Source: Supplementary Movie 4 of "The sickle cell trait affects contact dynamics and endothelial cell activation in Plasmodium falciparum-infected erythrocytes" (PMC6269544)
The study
The authors perfuse human red blood cells infected with the malaria parasite Plasmodium falciparum (strain FCR3, selected for binding to endothelial cells) over a layer of human dermal microvascular endothelial cells, and compare the motion of infected cells with normal haemoglobin (HbAA) and sickle cell trait (HbAS), at two parasite stages, trophozoite and schizont.

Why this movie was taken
It is the representative example of an infected HbAS red cell at the schizont stage (36 ± 6 h after invasion). Fluorescence microscopy, one grey-scale panel. The signal is SYBR Green, which stains DNA and so marks the parasite inside the red cell; the endothelial cells are not labelled. The focal plane is on top of the endothelial layer, so brightness can change as the parasite moves in and out of focus. Wall shear stress 0.03 Pa. The methods give 0.033 s between recorded frames; no clock is printed. White scale bar 20 µm.

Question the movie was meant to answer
How does a schizont-infected HbAS red cell move over the endothelial layer under flow, and how do its speed and fluorescence brightness vary along the way?

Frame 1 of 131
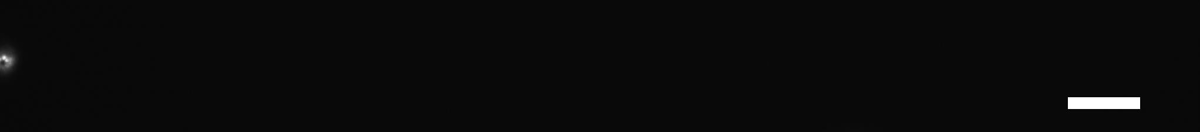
The infected red cell has just come into view at one end of the endothelial strip, carrying a schizont whose SYBR Green-stained DNA is the only biological signal here. The host membrane and the endothelial layer beneath are unlabelled, so the empty stretch ahead is probably continuous endothelium.

From other work, the parasite exports the adhesin PfEMP1 and displays it on knobs at the red cell surface, where it binds endothelial receptors such as CD36 and ICAM-1. These bonds resist flow and let infected cells roll or arrest in small vessels, sparing them clearance by the spleen. In HbAS cells, knobs tend to be fewer and abnormally enlarged and PfEMP1 display reduced, which should weaken tethering. A schizont also makes its host rounder and stiffer, which should shrink the contact area. The experiment asks how such a cell moves when 0.03 Pa of shear works against these bonds.

The parasite signal is compact, roughly 4–5 µm across, and uneven: bright DNA lies beside a darker patch, possibly the haemozoin-filled food vacuole. Its sharpness places the parasite near the focal plane, close to the endothelial surface. One frame cannot tell whether the cell is bound, rolling or drifting past.

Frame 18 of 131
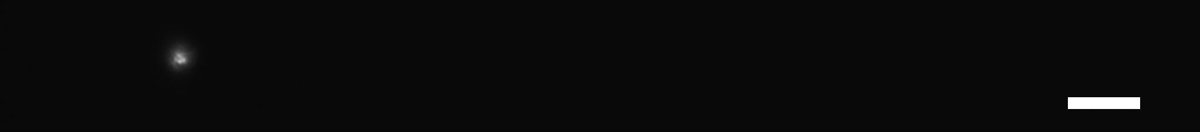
The infected cell is being carried steadily downstream close to the endothelium, with no arrest. It covers about 48 µm in 0.56 s, roughly 85 µm/s, so any PfEMP1 bonds are too few or too brief to stop it. That is plausibly near the speed of an untethered cell beside the wall at this shear, so bonding is not proven.

The parasite signal fades by frame 7, shows a ring of DNA around a dark centre at frame 8, sharpens into several bright spots, probably separate schizont nuclei, by frame 12, then blurs again. The dark centre, possibly the haemozoin-filled food vacuole, shifts to the upstream side by frames 9–10 as nuclei take its place, the direction expected if the underside of a forward-rolling cell is in focus. Bobbing of the whole cell could also contribute to the blur. The cell is faster around the dim phase, near 100 against 76–80 µm/s when the nuclei are sharp, but one cycle cannot establish a link. Because the cell entered part-way through a cycle, the distance it travels per turn cannot yet be given.

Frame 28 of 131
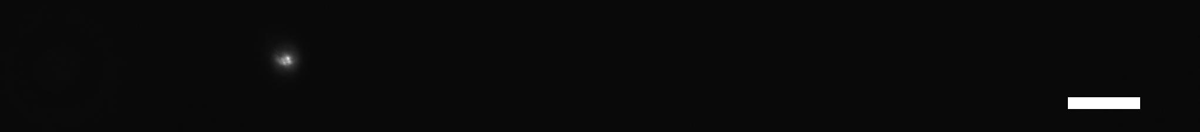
The infected cell keeps travelling downstream without arrest, and its motion and parasite brightness vary together again. It advances about 29 µm in 0.33 s, near 90 µm/s: roughly 80 µm/s while parts of the parasite's DNA are sharp, close to 100 µm/s as the signal dims by frames 24–25, then slower again as bright spots return by frame 28. This second match strengthens the link. A cell whose centre rises would meet faster flow as its parasite leaves focus, though brief PfEMP1 bonds near the wall could also cause the slowing. The two fast, dim phases lie about 18 frames and 53 µm apart, which hints at a regular tumble.

The DNA pattern rearranges from clustered spots to an oblique streak and back to spots. The streak lies off the flow axis, so motion blur is unlikely; the host cell is probably turning, although lifting may contribute.

By frames 27–28 a very faint, broad halo also enters from upstream. It is probably another DNA-bearing infected cell far above the focal plane.

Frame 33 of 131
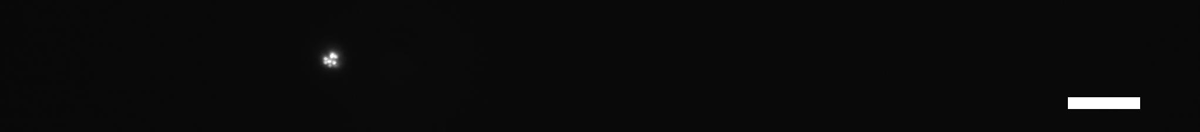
The infected cell is still carried downstream without arrest, now probably low over the endothelium with several schizont nuclei at focal depth. From a blurred cluster, about seven separate DNA spots become sharp by frame 33. This is far too fast for nuclear division, so existing nuclei are coming into focus. The cell covers about 13 µm in 0.17 s, close to 78 µm/s, so sharp DNA again accompanies the slower phase.

The nuclei travel with the cell but fall behind the whole DNA cluster by about 0.3–0.5 µm per frame, so those in its middle at frame 29–30 lie well upstream by frame 33 while others brighten on its downstream side. If focus is on the cell's underside, this is forward rolling. A 7 µm sphere rolling without slip at this speed would turn roughly 40° per frame and should scramble the pattern at once; the gradual drift suggests slower turning, with any PfEMP1 bonds too weak to enforce firm rolling.

The faint halo overtakes the cell near frame 32, moving several times faster. Another infected cell high in the stream is the likely source, and it shows how strongly the wall slows the cell in focus.

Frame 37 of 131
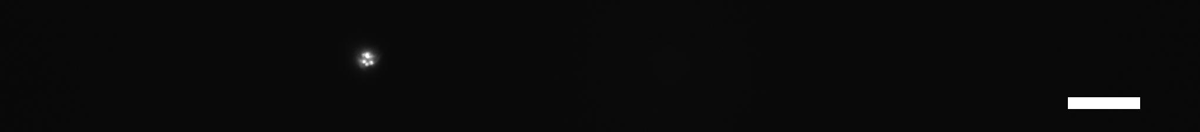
The infected cell is still moving downstream without arrest, in the slowest part of its cycle, and keeps up a forward roll as it slides over the endothelium. Individual schizont nuclei can be followed for several frames: most advance about 2.1–2.2 µm per frame, while the whole DNA cluster advances about 2.4 µm, near 74 µm/s. The nuclei thus slip back relative to the parasite; those on its upstream side fade as others brighten on its downstream side. If focus is on the cell's underside, this is the sense of rotation expected when flow shears a cell against a wall.

The lag of about 0.2–0.4 µm per frame means roughly 5–10° of turning per frame if these nuclei lie 2–2.5 µm from the rotation axis, and more if they lie nearer to it; either way it is well short of slip-free rolling. Substantial slip suggests that PfEMP1 bonds do not hold the cell firmly here, although weak, brief contacts remain possible. Sharp nuclei again coincide with the slower speed.

The faint halo of the other cell is now far ahead, travelling at about 570 µm/s, probably well above the wall.

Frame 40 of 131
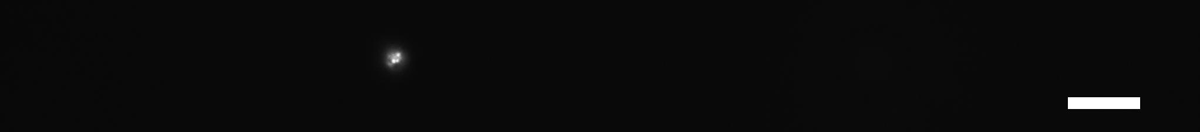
The infected cell keeps sliding downstream with its forward roll, which now carries the formerly sharp schizont nuclei out of focus. The cell advances about 7.8 µm in 0.1 s, near 79 µm/s, slightly up from the 74 µm/s of the slowest, sharpest frames. The nuclei that can be followed mostly advance only about 2.0–2.3 µm per frame and so keep falling back within the DNA cluster. The brightest nucleus of frame 37 fades as it reaches the upstream side, while another brightens on the downstream side by frame 40. The lag, about 0.3–0.5 µm per frame, again suggests turning well short of slip-free rolling, so firm PfEMP1 tethering still looks unlikely.

The parasite's DNA signal is also hazier by frames 39–40. Fading and the mild gain in speed therefore begin together. Rotation alone could start the dimming, but a small rise of the cell's centre would explain both changes.

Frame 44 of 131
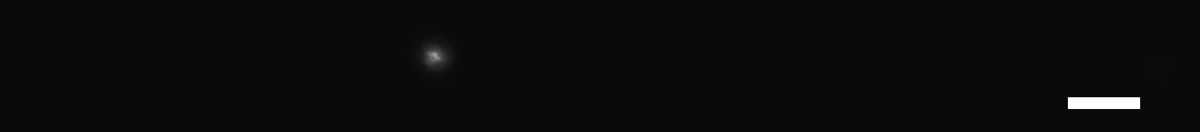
The infected cell is speeding up as its parasite leaves focus. It advances about 11 µm in 0.13 s, going from roughly 80 µm/s at first to about 90 µm/s over the last two steps. The schizont nuclei blur and fade into one hazy, oblique DNA patch over the same frames, so dimming and acceleration advance together.

The nuclei that stay visible still slip upstream within the cluster, so the forward roll continues. They also move faster themselves, from about 2.0–2.3 to about 2.5 µm per frame before they blur, so the acceleration is not just brightness shifting across the parasite.

Rotation could start the dimming, but the blur across the whole parasite favours some lifting as well. An uneven or flattened cell turning toward its edge would raise its centre into faster flow. Release of brief PfEMP1 contacts could also add speed, but the unlabelled membrane cannot show this.

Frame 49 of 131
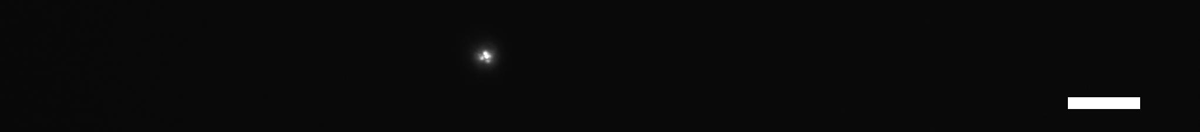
The infected cell slows as its parasite returns to focus, completing the fast, dim phase of the cycle. The schizont's DNA is dimmest as an oblique patch around frames 45–46, then resolves into about four bright nuclei or nuclear clusters by frame 49. Over the same frames, the cell drops from roughly 90 to 75–80 µm/s, covering about 14 µm in 0.17 s without arrest. This favours the cell's centre sinking into slower flow, although brief PfEMP1 contacts could add drag.

The oblique patch has the same tilt as the one at frames 25–26, and the nuclei at frame 49 reproduce the arrangement seen at frame 29, 20 frames and about 53 µm earlier. The same face of the parasite has therefore come round again, which points to one full turn per cycle rather than a half-turn. The cell then averages about 18° per frame, under half of slip-free rolling for a 7 µm sphere. Such slip is plausible for an untethered cell sheared beside the wall, so firm binding remains unlikely.

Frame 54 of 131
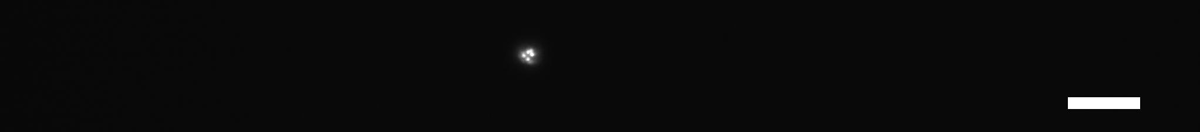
The infected cell stays in its slow phase, sliding downstream close to the endothelium while rolling forward, with no arrest. It covers about 12 µm in 0.17 s, near 73 µm/s, as the schizont's DNA resolves from blurred clusters into about six or seven nuclei by frames 51–52. Sharp DNA and slow travel therefore coincide again. The layout of these nuclei closely matches that of frames 30–34, so the same side of the parasite is again facing the focal plane, 19–20 frames later. This strengthens the case for one full turn in about 0.65 s.

Individual nuclei advance only about 1.8–2.2 µm per frame, against 2.4 µm for the whole DNA cluster. Upstream nuclei fade, a central one drifts to the upstream side, and others brighten downstream. With a mean turn of about 18° per frame, a lag near 0.5 µm per frame fits nuclei lying about 1.5 µm from the rotation axis, so nearly steady turning would suffice. The cell still slips substantially over the endothelium, and firm PfEMP1 tethering remains unlikely.

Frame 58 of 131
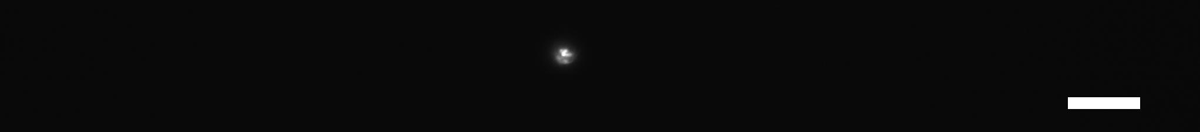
The infected cell is beginning to leave its slow phase: its forward roll carries sharp schizont nuclei out of focus, and the cell may be picking up speed. It covers about 10 µm in 0.13 s, roughly 75 µm/s, with the last two steps slightly faster (near 80 µm/s). That gain is close to measurement error.

The nuclei fade in sequence: the most upstream one dims first, then one on the cell's flank, while a DNA streak brightens on the downstream side and the opposite-flank cluster stays bright. Uneven fading points to rotation more than lifting of the whole cell. The difference between flanks suggests a somewhat tilted or wobbling tumble, or an asymmetric arrangement of nuclei. The nuclei advance about 2.0 µm per step at first and 2.3–2.4 µm later, still lagging the whole cluster, so slip continues and firm PfEMP1 tethering remains unlikely.

A similar blurring began around frames 39–40, about 18 frames earlier, supporting the repeating tumble. If it holds, a dimmer, faster phase should follow.

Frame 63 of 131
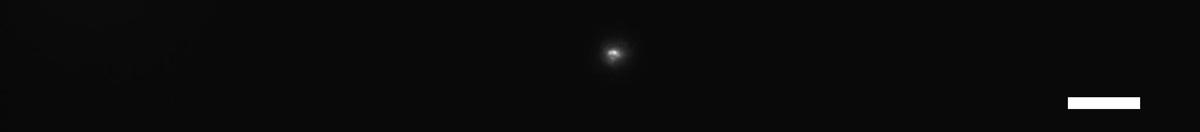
The infected cell enters the predicted dim, fast phase, so the link between parasite focus and speed holds for another cycle. It covers about 14 µm in 0.17 s without arrest, rising from near 80 µm/s to almost 90 µm/s by frames 62–63 as separate schizont nuclei blur into one hazy cluster. Dimming and the gain in speed proceed together. By frame 63 the blur spans most of the parasite, which suggests the cell's centre is rising into faster flow, although release of brief PfEMP1 contacts remains possible.

A nucleus on the downstream side at frame 59 brightens by frame 60, then appears to drift past the parasite's middle to its upstream side by frame 63. If it is the same nucleus throughout, the cell is turning roughly 15–18° per frame, under half of slip-free rolling and in line with one full turn per cycle of about 18–20 frames, without indicating firm tethering.

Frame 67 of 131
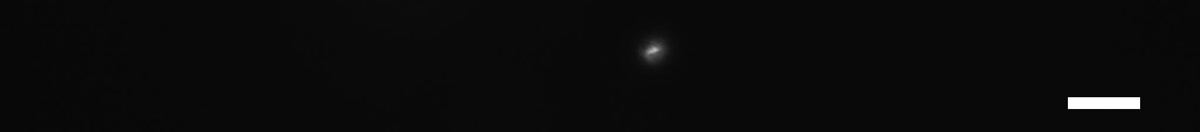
The infected cell has passed its fastest point and is already slowing while its parasite goes on fading, so speed and brightness part company in this cycle. It covers about 11 µm in 0.13 s without arrest, falling from nearly 90 µm/s at frames 62–63 to below 80 µm/s by frame 67, as the schizont's separate nuclei merge into one streak in a broad haze. If height alone set both, brightness should now be recovering; probably the turn is also bringing a part of the parasite with few nuclei toward the focal plane.

Nuclei that can still be followed keep lagging the cluster, so the forward roll with slip continues. The streak swings from along the flow at frame 65 to clearly oblique by frame 67, with a tilt opposite to the oblique patches of frames 25–26 and 45–46. The same face has therefore not simply come round again. Rolling about a fixed axis across the flow would not do this, so the tumble probably wobbles. Firm PfEMP1 tethering remains unlikely.

A second faint, broad halo now approaches from upstream at roughly 650 µm/s, probably another infected cell high in the stream.

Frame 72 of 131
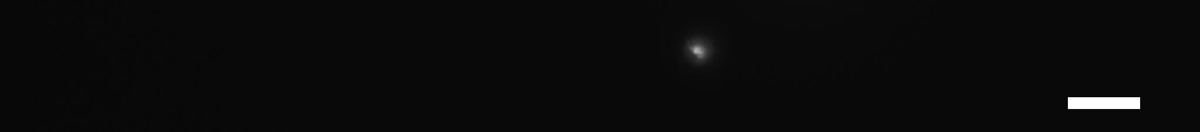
The infected cell is passing through the dimmest point of its tumble, yet it is already in slow travel, which weakens a strict link between faint parasite and fast travel. It covers about 12–13 µm in 0.17 s, near 76 µm/s, well below the near-90 of frames 62–63, while the schizont's DNA fades into a round haze around frames 69–71 and brightens only by frame 72. Summed over the parasite and its haze, the DNA signal does not fall, so the nuclei are blurred rather than lost. If depth alone set both, the slowest travel should not overlap the blurriest signal. Orientation of the nuclei relative to the focal plane, or brief PfEMP1 drag, may also contribute; arrest does not occur.

The DNA streak steepens, shortens to a compact spot by frame 70, then reappears tilted the opposite way. Tumbling with a wobble could do this, or one group of nuclei could be replacing another in focus. The overhead halo sweeps past near frame 70 but is far too faint to account for the haze.

The brightness minimum near frame 70 comes about 25 frames after the one at 45–46, although the speed maxima of these cycles lay only about 18 frames apart, so the brightness cycle is less regular than the speed cycle.

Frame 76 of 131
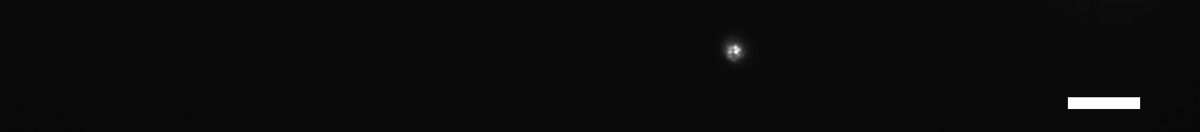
The infected cell brings its parasite back into focus during its slow travel, sliding downstream close to the endothelium without arrest. It advances about 10 µm in 0.13 s, near 75 µm/s, as the schizont's haze resolves into about four bright nuclei by frames 74–75, with a further one brightening on the downstream side by frame 76. The DNA signal recovers strongly with little change of speed, so brightness again lags the slowing and probably depends partly on which nuclei rotation brings into focus.

A bright nucleus near the parasite's middle at frame 73 drifts to its upstream side and weakens relative to the downstream nuclei, which brighten. The tracked nuclei advance about 2.1–2.2 µm per frame against 2.4–2.5 µm for the cluster, so the forward roll goes on. Substantial slip continues, and firm PfEMP1 tethering remains unlikely.

The nuclear layout here does not reproduce that of frames 51–54, unlike the close repeat one turn earlier. The parasite is now showing a different face, which supports a drifting rotation axis and helps explain why this brightness cycle took about 24 frames.

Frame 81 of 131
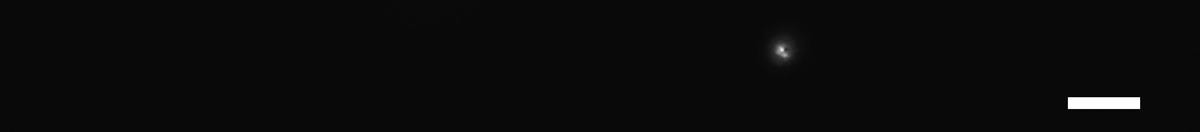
The infected cell is leaving its slow, sharp phase, and its forward roll is carrying the schizont's nuclei past the point nearest focus. It covers about 13 µm in 0.17 s, near 80 µm/s against 75 before, with no arrest.

Upstream nuclei fade by frame 78, and a compact group of three moves from the downstream side of the parasite to slightly upstream of its middle, then blurs by frame 81. The group advances about 2.3–2.4 µm per frame while the whole DNA signal advances about 2.7 µm, so forward turning with slip persists and firm PfEMP1 tethering remains unlikely.

The three nuclei are still sharp through frame 79 although the cell is already slightly faster, so speed can begin to rise before the parasite leaves focus. A dark gap, possibly the haemozoin-filled food vacuole, appears on the downstream side by frames 80–81, probably turned into view by the roll.

A third faint halo enters from upstream around frame 78 and overtakes fast, again probably an infected cell carried high above the endothelium.

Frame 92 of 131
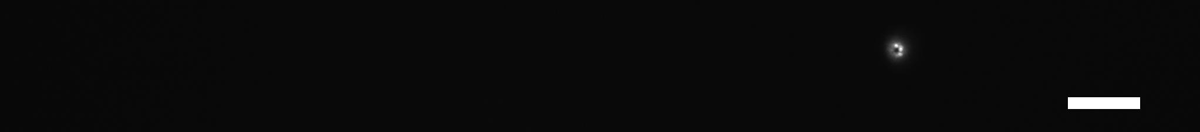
The infected cell completes another fast, dim phase and then drops back into its slow, sharp one, still without arrest. It covers about 32 µm in 0.36 s, near 90 µm/s while the schizont's DNA blurs into an oblique streak and then a broad haze, and slows to about 76–80 µm/s only over frames 90–92, as nuclei sharpen. Here the dimmest point, frames 87–88, falls within fast travel, so the mismatch near frame 70 looks like cycle-to-cycle variation. Blur over the whole parasite again favours its centre rising into faster flow, although loss and return of brief PfEMP1 contacts could add to the speed change. The third overhead halo passes during this phase at about 700 µm/s, roughly eight times faster, so the cell in focus remains close to the wall even when it is fast.

By frame 90 the nuclei form a ring around a dark centre, and by frame 92 three on the downstream side shine brightest as the dark centre shifts upstream. It is probably the haemozoin-filled food vacuole, with daughter nuclei around it. The face resembles the one seen at frames 8–9, so the tumble has brought an earlier view back after several turns. Brightness minima now lie about 18 frames apart, against about 25 before, so the tumble recurs but is not strictly periodic.

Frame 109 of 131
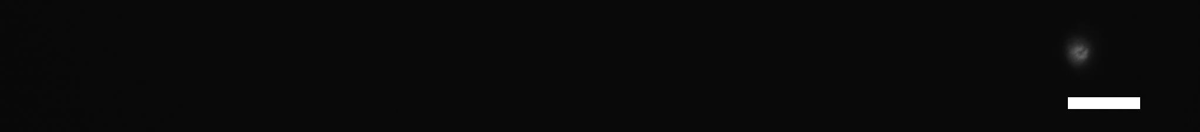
The infected cell enters a longer fast phase, probably riding slightly higher above the endothelium, and has not yet dropped back into its slow phase. It covers about 50 µm in 0.56 s without arrest, rising from roughly 77 µm/s while the schizont's nuclei are still sharp to about 97 µm/s over frames 99–103, as its DNA becomes a broad, dim haze. A nuclear group shifts from downstream toward upstream between frames 92 and 95, consistent with continued forward roll.

By frame 109 the DNA recovers slightly into a ring or crescent around a darker centre, resembling the ring of frame 90, which suggests another turn completed in about 19 frames. Speed nevertheless stays near 90 µm/s. Rotation may be bringing nuclei back into view while the cell remains partly lifted. A dip in the unlabelled endothelial surface, sustained lift or fewer brief PfEMP1 contacts could prolong the fast phase. The dimmest point, near frames 102–103, comes about 15 frames after the last, so brightness is less regular than rotation. The total signal also falls toward this end of the strip, which may be uneven illumination and would exaggerate the dimming.

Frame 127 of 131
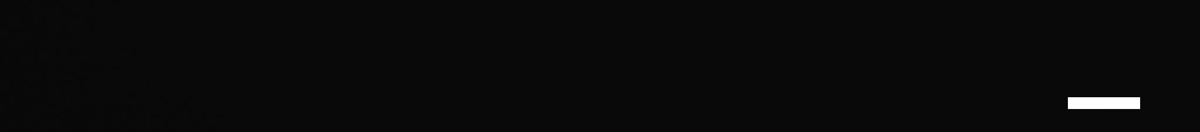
The infected cell drops out of its long fast phase as its parasite returns to focus, then leaves the observed stretch without ever arresting. It slows from about 88 to roughly 77–82 µm/s and holds that pace until it crosses the edge at frames 121–122, slightly faster than most earlier sharp phases. The schizont's DNA resolves from a ring into two bright nuclei by frame 112, about five around a darker centre by 115, and a compact trio by 118. This sequence closely repeats that of frames 91–95, 19–20 frames and about 56 µm earlier, so the cell has made another full turn while its centre again sits lower over the endothelium. The nuclei lag the cluster by about 0.5 µm per frame, consistent with forward rolling.

Over the whole transit, the cell covers about 330 µm in 4 s, averaging 82 µm/s. Its speed rises and falls about every 19 frames, once per turn, while brightness follows less regularly. This favours a cell sheared along the wall, turning with much slip and some wobble, although brief PfEMP1 contacts remain possible. No DNA signal remains by frames 124 and 127. One HbAS cell cannot show how haemoglobin type alters this motion.

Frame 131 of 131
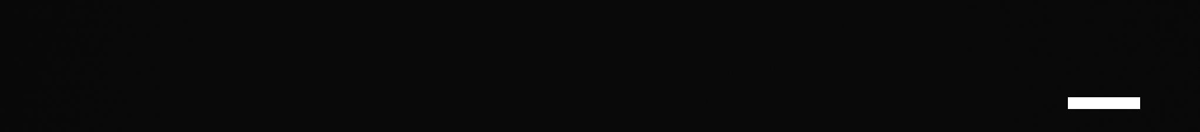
The endothelial strip shows no infected cell from frame 127 to 131: no SYBR Green-stained parasite DNA is visible, so the schizont-carrying cell has not come back and no second infected cell has entered near focus. The unlabelled endothelium and any uninfected red cells, which carry no nucleus, would be invisible here, so the dark field does not mean that the surface is bare.

The transit therefore ends as a passage without arrest within the observed stretch; whether the cell bound further downstream cannot be known. The swings in speed and parasite brightness remain best explained by uneven tumbling with slip close to the wall. Weak, short-lived PfEMP1 contacts could contribute to the slow phases, but separating them from purely hydrodynamic motion would need a labelled membrane, receptor blocking, or comparison with non-binding cells.

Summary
The schizont inside this HbAS red cell reports its host's motion through its DNA. Shear drives the cell along the endothelium, while PfEMP1 on the host membrane could in principle bind endothelial receptors and resist. The cell entered at 0 s and left at about 4.0 s (frames 121–122), covering roughly 330 µm at an average of 82 µm/s without arrest. It alternated between slower phases with sharp nuclei (72–80 µm/s, for example near 1.1 and 1.7 s) and faster phases with dim, blurred DNA (88–98 µm/s, for example near 0.8, 1.5, 2.8 and 3.3 s). Speed peaks recurred every 0.55–0.75 s, on average about 19 frames. Nuclear layouts returned after 19–20 frames (frames 29–34 and 49–54; 91–95 and 111–114), so one cycle is about one full turn, made while the cell travels 53–56 µm. Nuclei lagged the whole DNA signal in sharp phases, which is forward rolling with slip. Uneven tumbling, with the cell's centre rising and sinking in the shear gradient, best explains the cycles. Brief adhesive contacts remain possible; firm tethering is unlikely. At least three very blurred, faint signals, probably infected cells high in the stream, overtook at about 570–700 µm/s. The field was empty after the exit.

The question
The infected cell moves continuously downstream, rolling forward with slip and wobble rather than rolling firmly on the endothelium. Its speed varies between about 72 and 98 µm/s, and peak brightness varies against it (correlation about −0.77, with no consistent lead of dimming over speed). Frames 33–37 and 51–54 show the slow, sharp state; frames 44–46 and 98–103 the fast, dim one. The link is loose: at frames 64–71 the cell slowed while its DNA went on blurring, and in frames 77–79 it was slightly faster while nuclei stayed sharp. The movie answers the descriptive question clearly for one cell, but only partly explains the cause, since membrane, contacts and height are unseen. Alone it cannot show an HbAS effect. In the same paper, two HbAA schizont examples travel more slowly (roughly 40 and 63 µm/s) and repeat their DNA pattern more faithfully each turn, and a second HbAS schizont travels at about 87 µm/s. That is consistent with weaker holding of HbAS cells, but these are selected examples.

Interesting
First, the parasite turns about 18° per frame on average, against roughly 40° for slip-free rolling of a 7 µm sphere. Classical theory for a free rigid sphere near a wall gives roughly 17–25°, and simulations matched to bead experiments give faster rotation (PMC4968475). The turning rate is therefore no faster than that of an untethered cell, and perhaps slower. A larger or non-spherical host, or a parasite turning less than the membrane, could lower it. Confidence is good for the turn period and low for the cause; labelling membrane and DNA together would test it.

Second, speed cycles are fairly regular but brightness minima lie about 14–25 frames apart, some faces repeat after one turn and others do not, and the DNA pattern tilts off the flow axis in both senses. A wobbling axis, from an asymmetric host cell, an off-centre parasite or an uneven endothelium, could cause this. I am fairly confident of the wobble, not of its cause. Repeating the flow over bare glass, with receptor blocking, would separate these from adhesion.

Third, only about five to seven nuclei resolve at once, sometimes ringing a dark centre that is probably the haemozoin-filled food vacuole. Since P. falciparum makes about 20 merozoites on average, with DNA replication starting at about 30 h (PMC10723702), this may mean an early schizont, or nuclei hidden by overlap. Confidence is moderate for the ring and low for stage; confocal nuclear counts and haemozoin imaging would tell.

